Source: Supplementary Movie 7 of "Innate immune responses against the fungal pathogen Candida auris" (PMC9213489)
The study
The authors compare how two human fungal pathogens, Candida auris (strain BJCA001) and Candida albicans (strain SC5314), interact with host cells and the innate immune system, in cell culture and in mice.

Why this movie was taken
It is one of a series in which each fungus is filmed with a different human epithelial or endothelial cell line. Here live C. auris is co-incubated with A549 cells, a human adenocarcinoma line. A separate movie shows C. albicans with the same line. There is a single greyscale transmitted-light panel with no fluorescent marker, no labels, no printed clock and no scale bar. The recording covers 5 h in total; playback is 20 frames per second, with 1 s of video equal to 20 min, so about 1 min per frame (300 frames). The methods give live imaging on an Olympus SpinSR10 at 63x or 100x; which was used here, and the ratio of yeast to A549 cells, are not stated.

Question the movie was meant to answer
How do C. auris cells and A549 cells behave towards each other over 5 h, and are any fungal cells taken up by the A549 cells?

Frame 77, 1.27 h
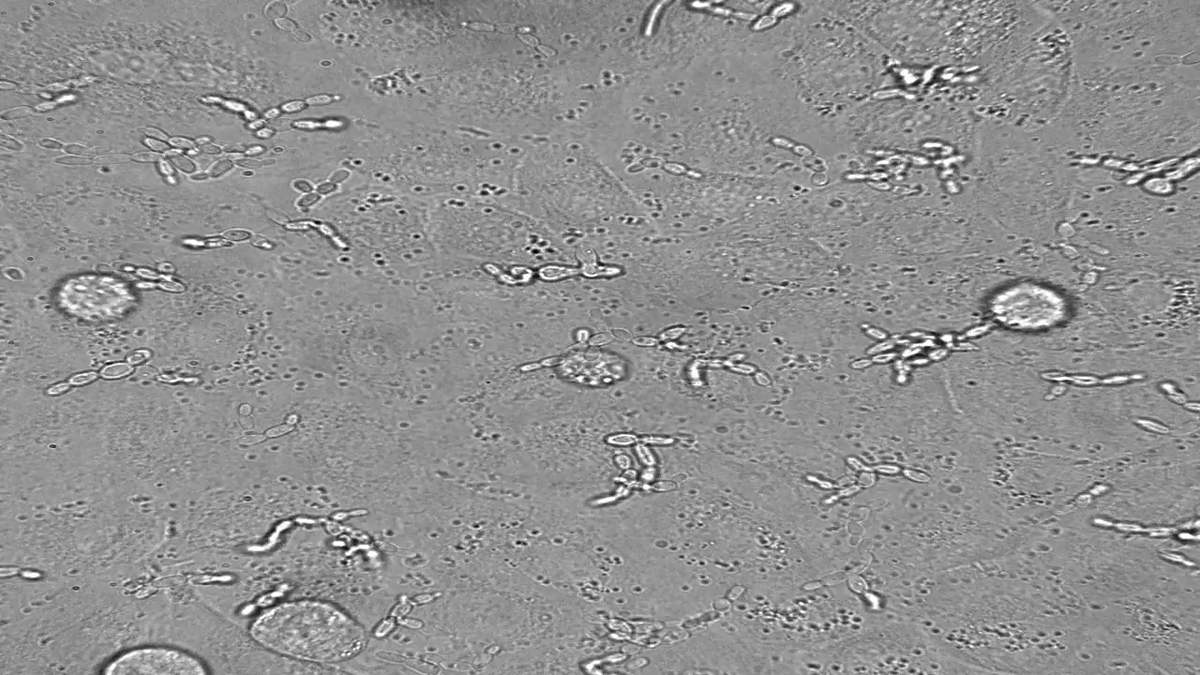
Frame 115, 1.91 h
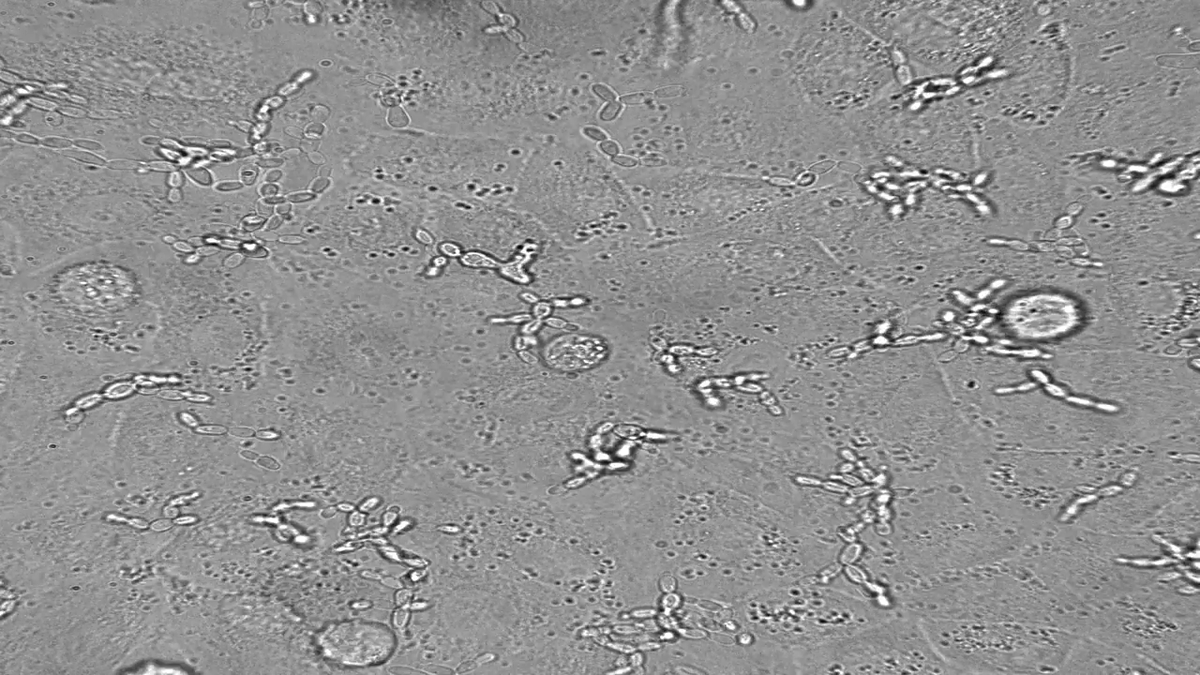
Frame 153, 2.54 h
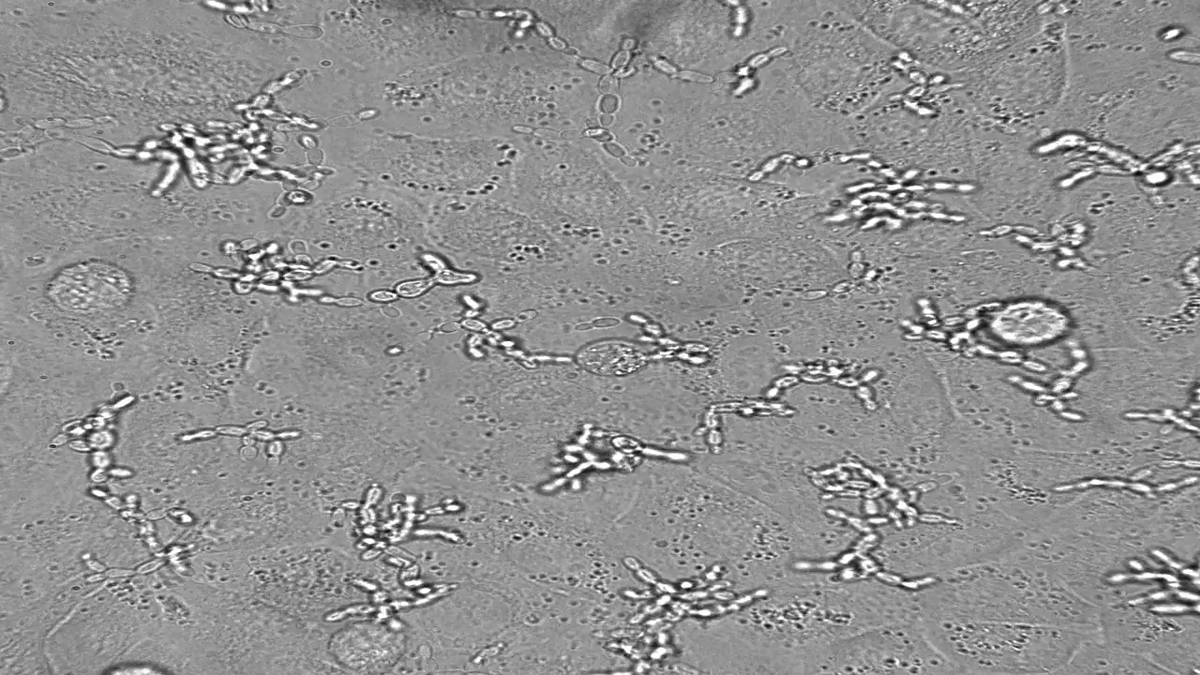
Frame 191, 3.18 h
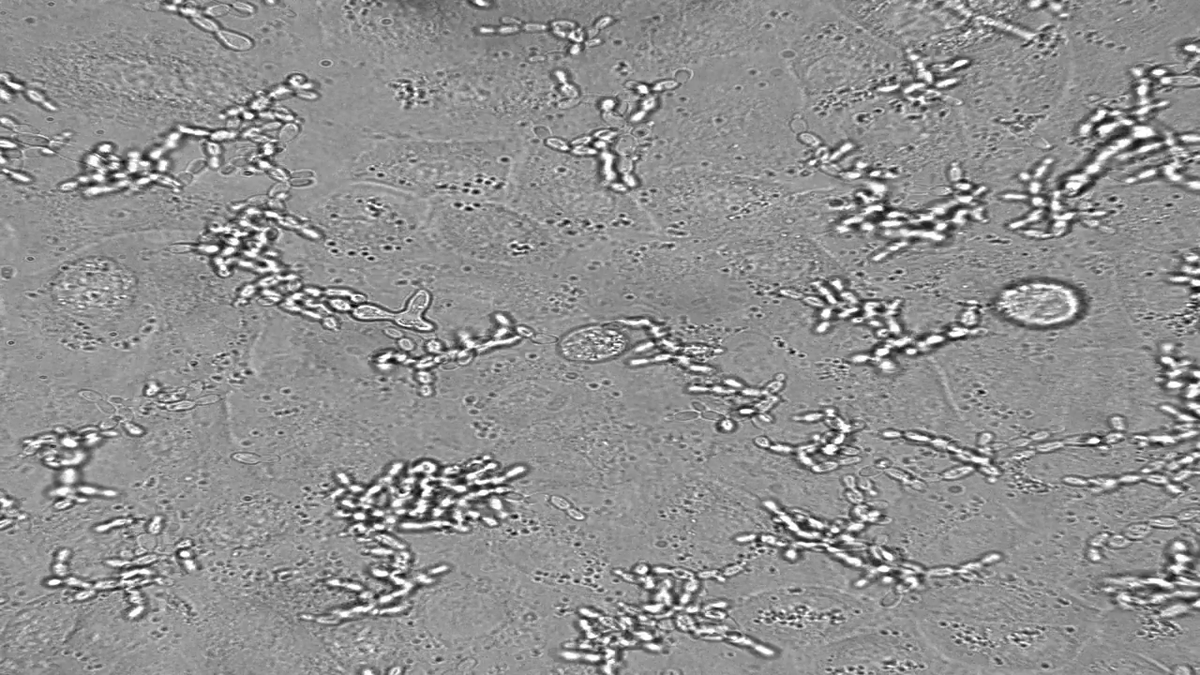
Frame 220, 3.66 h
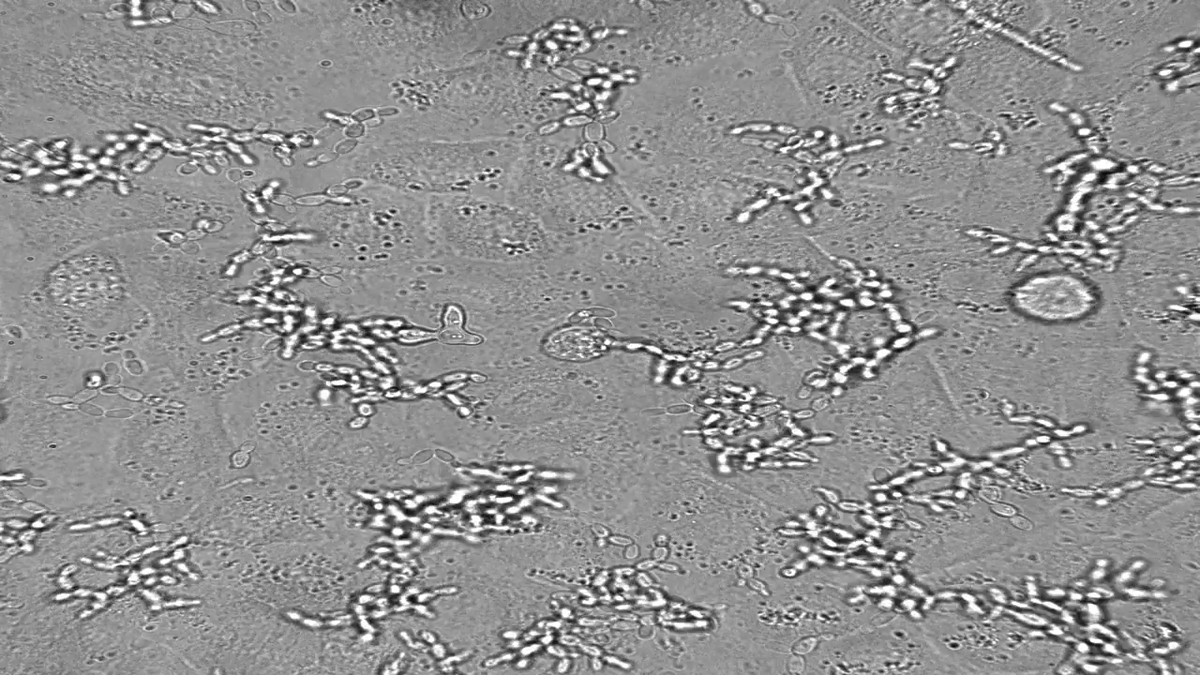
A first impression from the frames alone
Smooth filaments enter from the same side and may radiate from one unseen filamentous colony in a yeast-form culture. Seen: a smooth, unpinched filament enters at the upper middle by about 1.0 h and its tip blurs after about 1.57 h. A filament then re-enters at almost the same place by about 4.0 h. The upper-right strand advances along its own axis from about 2.4 h and bears a lengthening side branch from about 4.3 h. Traced back by eye, the late upper-middle filament and the upper-right strand seem to meet a short way above the field. Established: ordinary C. auris mainly grows as yeast and rarely filaments. Inference: one colony outside the field may supply all of these filaments, and the second upper-middle filament may even be the first returning to focus. It could be a rare C. auris filamentous variant, a host-induced form, or a contaminating fungus. Branching and steady extension argue against an inert fibre.

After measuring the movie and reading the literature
Unidentified growing hyphae in a C. auris film
Three smooth fungal threads really do grow in from the top edge of one film that should show only yeast-form Candida auris; the film cannot identify the species, but they look, measure and grow much like the Candida albicans hyphae of the companion film, so a stray contaminating cell is the likeliest, though untested, explanation.

The species of these filaments cannot be determined: sequencing or a tagged strain would be needed, and neither exists for this film. What follows separates what is seen from what is inferred.

Seen. Almost all the fungus is C. auris budding into pinched chains over A549 cells. Three smooth filaments also come in from the top edge. One enters the upper middle near frame 57, then lifts out of focus; another enters nearby near frame 230; a third crosses the upper right and later carries a side branch. All three advance at the tip, at 2.55, 2.34 and 2.29 stretch-corrected pixels per frame with r2 of 0.99 or better. The branch lengthens from a nearly fixed base. This is growth, not a sliding fibre. The second upper-middle filament enters tip first, so it is unlikely to be the first one simply refocusing.

A common source is possible but weakly supported. The late upper-middle and right axes cross a short way above the field, but two lines must cross, and the bent early filament adds no stable third line. No origin is in view.

Inferred. The companion film of C. albicans with A549 shows hyphae of the same look. Mean widths match, 15.2 against 15.5 pixels, though only 3 of 6 individual widths fall inside the C. albicans range. All three filaments grow somewhat slower than the two C. albicans hyphae tracked, 2.73 and 3.25. No long filament was seen in 69 sampled frames from four other C. auris films, but short smooth rods occur on C. auris clusters, and an automatic detector could not separate them from hyphae. Published work on this same strain describes filaments favoured by low temperature and days of growth, with 37 C returning them to yeast (PMC6258701).

I therefore favour C. albicans carry-over at about 60%, filamentous C. auris at 22%, another contaminant at 15% and an inert object at 3%. The parent cell was never seen, and the authors report no contamination, so the label of artefact is a judgement about the likeliest cause, not a demonstration.

The source paper does not mention the filaments. Its figures and legends for epithelial co-culture show Caco-2 images and A549 adhesion counts, not this film, and it treats filamentous BJCA001 as a separately prepared cell type.

The first reader's observation of growing filaments holds. The single colony is untested. The exciting reading, filamenting C. auris, remains open but is the less likely one. The practical value is a caution about one film, not about the paper's wider conclusions.

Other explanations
1) Filamentous C. auris BJCA001 or a host-induced form, about 22%. For: this strain can make hypha-like septate filaments, and the authors used prepared filamentous cells elsewhere in this paper. Against: typical yeast never filamented in the published in vitro tests; over 99% of filamentous cells reverted to yeast at 37 C on synthetic media (the recording temperature is not explicitly stated in the passages read); 0 of 4 other C. auris movies. 2) Another filamentous contaminant, about 15%. For: shape alone cannot exclude it, and the slightly lower speed fits as well. Against: C. albicans was in use in the paired experiment. 3) Inert sliding fibre, about 3%: against it are near-linear tip advance and a branch lengthening from a nearly fixed base. Sub-claims: one off-field source for all filaments is possible, not shown; late filament as the first merely refocusing, about 10%.

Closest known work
Nearest paper opened: PMC6258701. Same: strain BJCA001, septate filaments resembling C. albicans hyphae. Differs: they followed mammalian passage, low temperature and days of culture, and 37 C drove cells to yeast. Left as new only if the species were C. auris: filaments within 1-5 h in epithelial co-culture. PMC12717273 (opened): clade V C. auris filaments in killifish, 48 h, lethality at 37 C; other clade, in vivo. PMC9213489 (source, opened): Movie 8 is the closest match in pixels. PMC12884456 (opened): C. albicans hyphal imaging; search found no rate to compare. Only openings seen in search: PMC7067593 (genotoxic stress), PMC8664941 (ELM1), PMC11257696 (GFC1), PMC11537075 (Ume6); none describes this.

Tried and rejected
An automatic smooth-rod detector failed its purpose: it scored the late filament 122 and C. albicans up to 117, but C. auris yeast chains also scored high (HeLa 139, Caco-2 102, HaCaT 97), so it does not separate filaments from raised chains; absence elsewhere rests on eye inspection of sampled frames. A first run gave no output. The HeLa frame-240 hit is a short smooth rod on a yeast cluster: smoothness alone is not diagnostic. A thick curved rod at lower right in the main film traces to a raised yeast chain. Tip tracking failed on one C. albicans hypha (r2 0.001) and several kymograph lines missed, so the speed comparison has two C. albicans hyphae only. Internal texture was not used as a fiducial, because the strand lies over granular A549 cytoplasm. No microns given: no scale bar.

